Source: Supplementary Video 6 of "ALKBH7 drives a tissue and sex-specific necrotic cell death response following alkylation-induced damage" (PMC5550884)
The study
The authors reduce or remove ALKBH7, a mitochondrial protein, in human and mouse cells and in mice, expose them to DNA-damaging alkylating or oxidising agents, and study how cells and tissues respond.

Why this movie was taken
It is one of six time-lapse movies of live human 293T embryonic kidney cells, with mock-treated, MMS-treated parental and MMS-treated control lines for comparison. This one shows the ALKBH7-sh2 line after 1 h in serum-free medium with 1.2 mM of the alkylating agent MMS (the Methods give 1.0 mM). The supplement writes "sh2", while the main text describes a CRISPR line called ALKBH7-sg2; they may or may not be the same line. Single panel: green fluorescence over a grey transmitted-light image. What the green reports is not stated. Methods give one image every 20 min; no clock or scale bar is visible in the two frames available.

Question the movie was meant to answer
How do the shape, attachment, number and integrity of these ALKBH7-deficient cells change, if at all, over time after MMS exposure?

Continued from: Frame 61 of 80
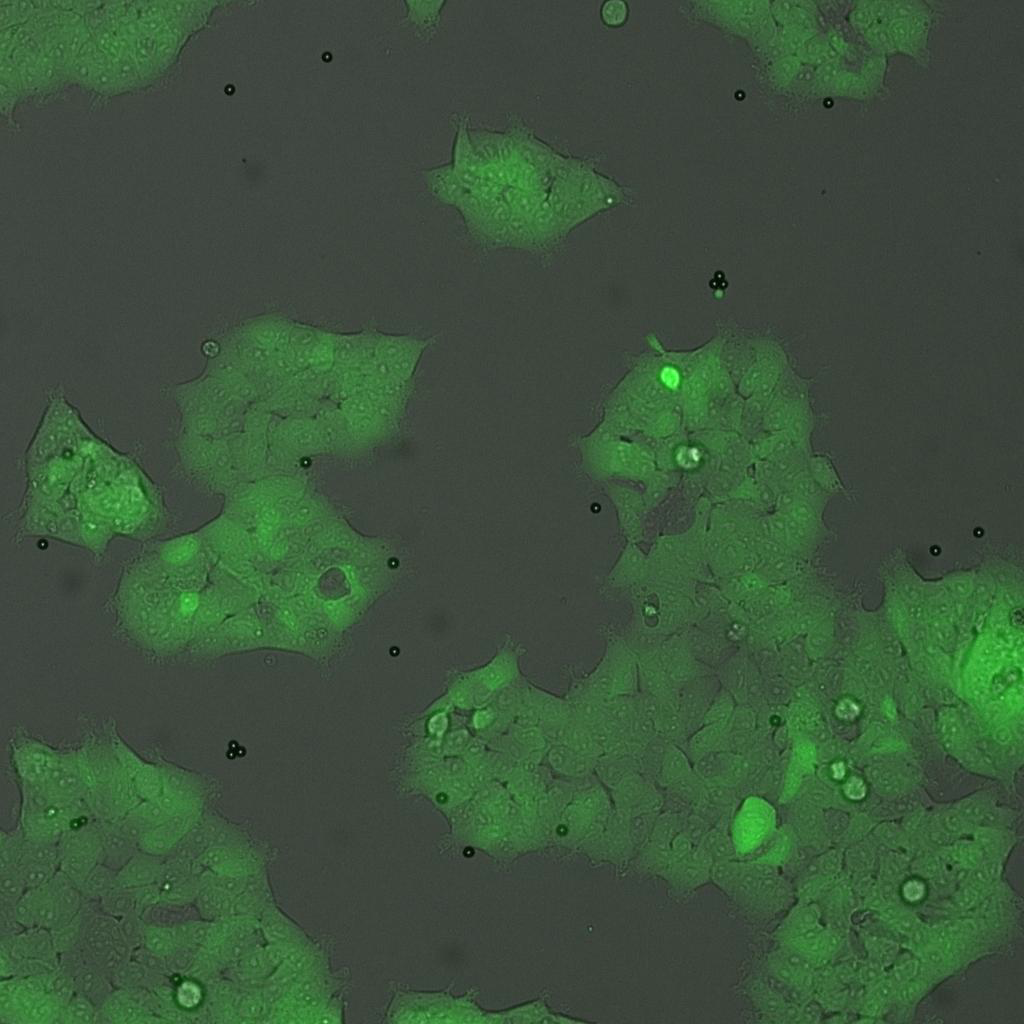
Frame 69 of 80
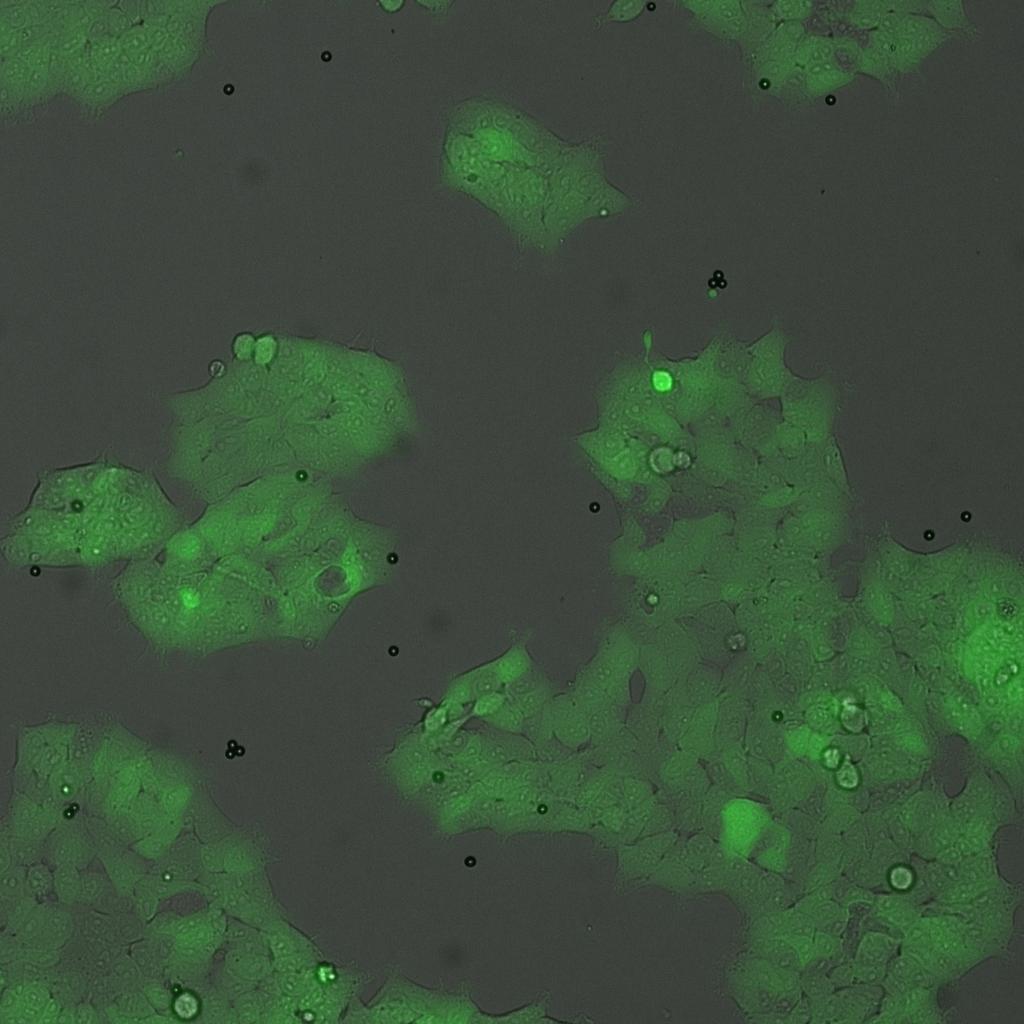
By about 22.7 h, two more cells probably divide. On the far edge of the upper bridged island, a cell rounds by frame 64, stays a smooth ball to frame 67, blebs at one end at frame 68 and is two similar, fluorophore-filled lobes by frame 69. Roughly 100 min from rounding to cleavage fits mitosis. In the upper part of the lower-left sheet, a cell rounds by about frame 62 with a bar across it like a metaphase plate, throws out blebs at frame 66 and flattens over the next three frames. So some cells can still enter and leave mitosis, although their DNA may be damaged. The large oval cell in the main sheet, which I suggested was entering mitosis, instead becomes angular without splitting.

Cells also keep spreading. The once-compact island draws in its peak, flattens and touches its neighbour by about frames 66-69.

Death remains local. Clusters of small, very bright bodies appear at the lower-left sheet's edge from about frame 63 and do not re-form a cell, probably apoptotic fragments, and one upper-branch sphere becomes paler beside a smaller one, possibly through swelling or leakage. MMS-treated control cells are still blebbed and shrunken at this time, so survival in this line stands out.

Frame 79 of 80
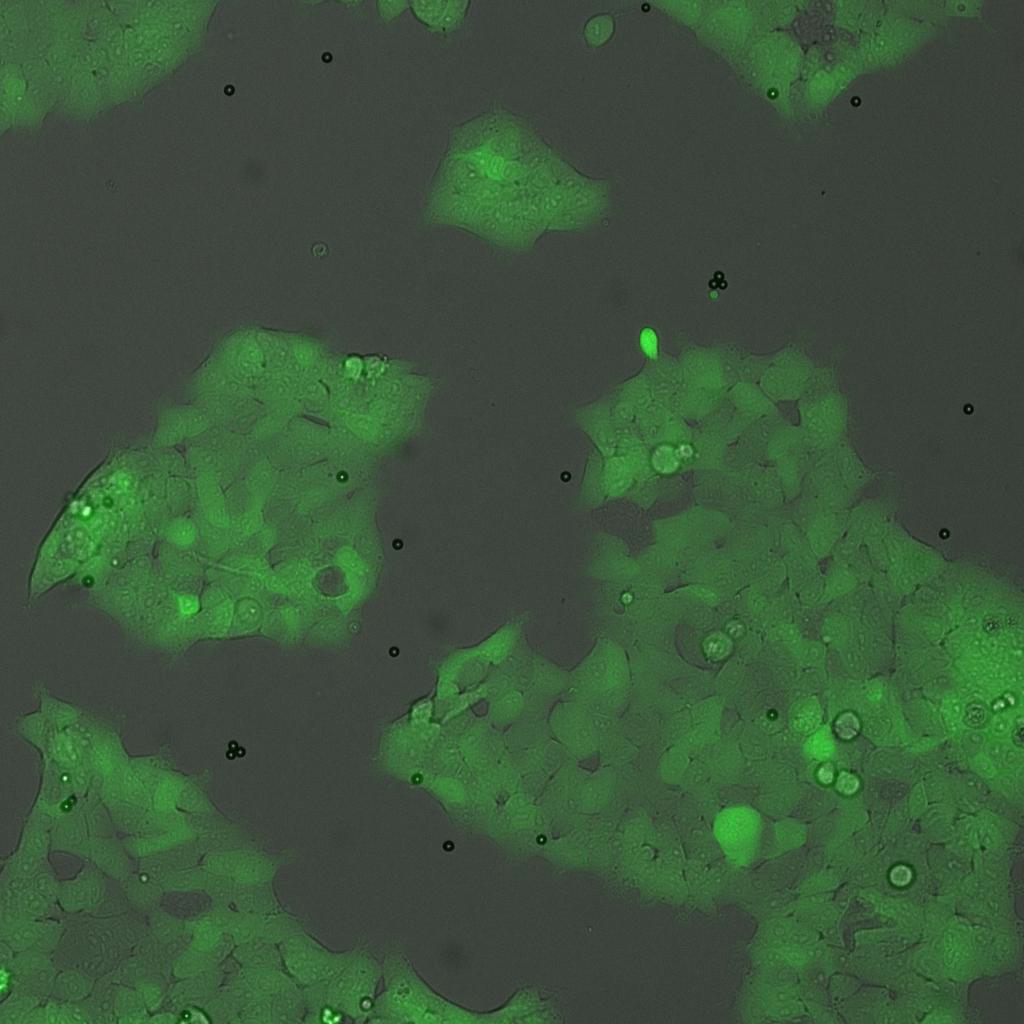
About 26 h in, most cells still crawl, pull and spread, so the population has not lost ATP. The pinched pair on the upper bridged island flattens into its margin by about frame 72, which supports a completed division. The once-compact island fuses with its neighbours, then by frames 77-79 draws its outer edge into a taut arc with small bright bodies above it, probably actomyosin contraction with local blebbing. The main sheet closes its upper notch.

The small bright cell on the upper branch elongates, moves out along its process and settles at the margin as a teardrop, so it was poorly attached rather than dying.

On the upper island's far margin, another cell rounds by frame 76, carries a bar across its middle at frames 76-78 and is two apposed bodies by frame 79, one smooth and one covered in blebs. Cytokinesis with blebbing of one daughter explains this best, though apoptosis of half a pair is possible.

Injury stays scattered. In the lower-left sheet, a cell that had sat as a sphere since early in the movie breaks into a cluster of bodies at frames 72-75, then becomes a smooth mound by frame 76, so it blebbed without clearly dying. One sphere drifts across the main sheet, so it is poorly attached. Widespread blebbing, as in the MMS-treated controls, is absent.

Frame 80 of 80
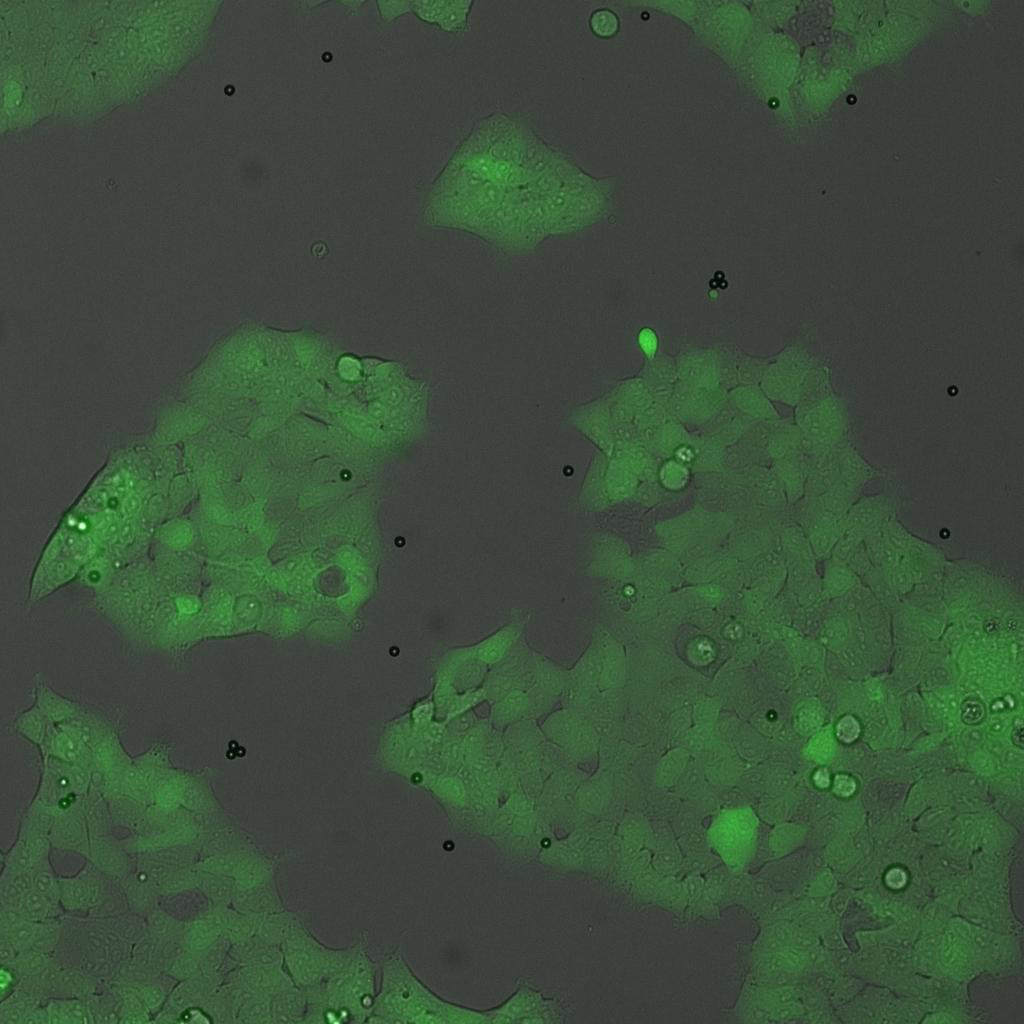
At the last time point, about 26.3 h, most cells remain spread, joined and fluorescent, and the small change over these 20 min is again in rounded cells. On the upper island's far margin, the blebbing body flattens into the margin while its smooth partner stays a fluorophore-filled ball beside it. Two daughters re-spreading one after the other would look like this, so a late division is likely, though the ball's fate is unknown. The solitary cell also rounds into a smooth ball, probably from weak adhesion, as it has rounded and re-elongated before.

Spheres on the upper branch and main sheet shift over flat neighbours that barely move, so they are loosely held. Those spheres could be dying, but nothing here tests their viability.

Across the movie, spreading, island fusion and repeated divisions argue against general energy collapse. Cells here nearly double the area they cover, as mock-treated cells and the ALKBH7-sh1 line also expand, whereas MMS-treated parental and control-sh cells shrink into blebbed clumps. That supports protection by ALKBH7 loss, although each condition is one field and the knockdown is not shown here.

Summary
293T cells keep their shape by balancing integrin and cell-cell adhesion against actomyosin tension, with ATP powering both this machinery and the pumps that control volume. In related cells, alkylation damage overactivates PARP1, drains NAD and ATP, and causes necrosis (PMC3480502). Here most cells instead re-spread and keep cycling. Ragged islands flatten over the first 100 min, and gaps within the sheets close by about 5-8 h. One compact island keeps blebbing until about 14 h, then flattens by about 17 h and joins its neighbours by the end. The area covered by cells rises from about 24% to 46% of the field. At least eight cells probably divide, from the first 20-40 min to the last hours, most showing a round cell that pinches into two similar lobes and then flattens. A few cells break into fragments that fade or persist, as in apoptosis, but several others that look fragmented later smooth or flatten. At 26.3 h the sheets are broader, joined and fluorescent, with scattered spheres and bright bodies whose viability is unknown.

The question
With its companion movies, this one answers fairly well. Shape and attachment improve, as in mock-treated cells, whose covered area goes from about 22% to 38%. MMS-treated parental and control-sh cells instead start to draw in and roughen by about 5-6 h, are widely blebbed by about 8 h and never recover; their area falls from 27% to 21%, 18% to 16% and 30% to 22%. The ALKBH7-sh1 line spreads like this one. Two knockdown lines against three control movies therefore support protection, but each is a single field and confirmed loss of ALKBH7 is not shown. Early re-spreading is not an ALKBH7 effect, because mock cells do it too. Number rises through division, though it is not counted. Integrity is less certain: blebbed control cells also stay fluorescent, so keeping the reporter does not prove a cell alive. Movement and division are the stronger evidence.

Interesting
First, cells divide throughout, so the surviving population is not arrested as a whole. Those dividing in the first hours were probably already near mitosis; later ones may have repaired their DNA, received little damage or bypassed a checkpoint. Division is very likely; the reason is a guess. A FUCCI cell-cycle reporter with γH2AX staining of the daughters would separate these.

Second, much of the brief blebbing accompanies division, and some spheres stay round for 4-11 h before they bleb and split or flatten. Such long rounding could be mitotic arrest with slippage, or poor adhesion. I am fairly confident of the timing, not the cause. Labelled histones with a caspase reporter would test it. The blebbing in MMS-treated controls differs: it spreads across whole sheets and does not reverse.

Third, fluorophore-poor areas persist within sheets. On the upper branch, transmitted light shows nucleated cells there, so low reporter expression is more likely than a hole, though leakage is possible. The round space in the left-hand island could be a lumen, vacuole or non-expressing cell. Confocal stacks with membrane and propidium iodide labels would distinguish them.

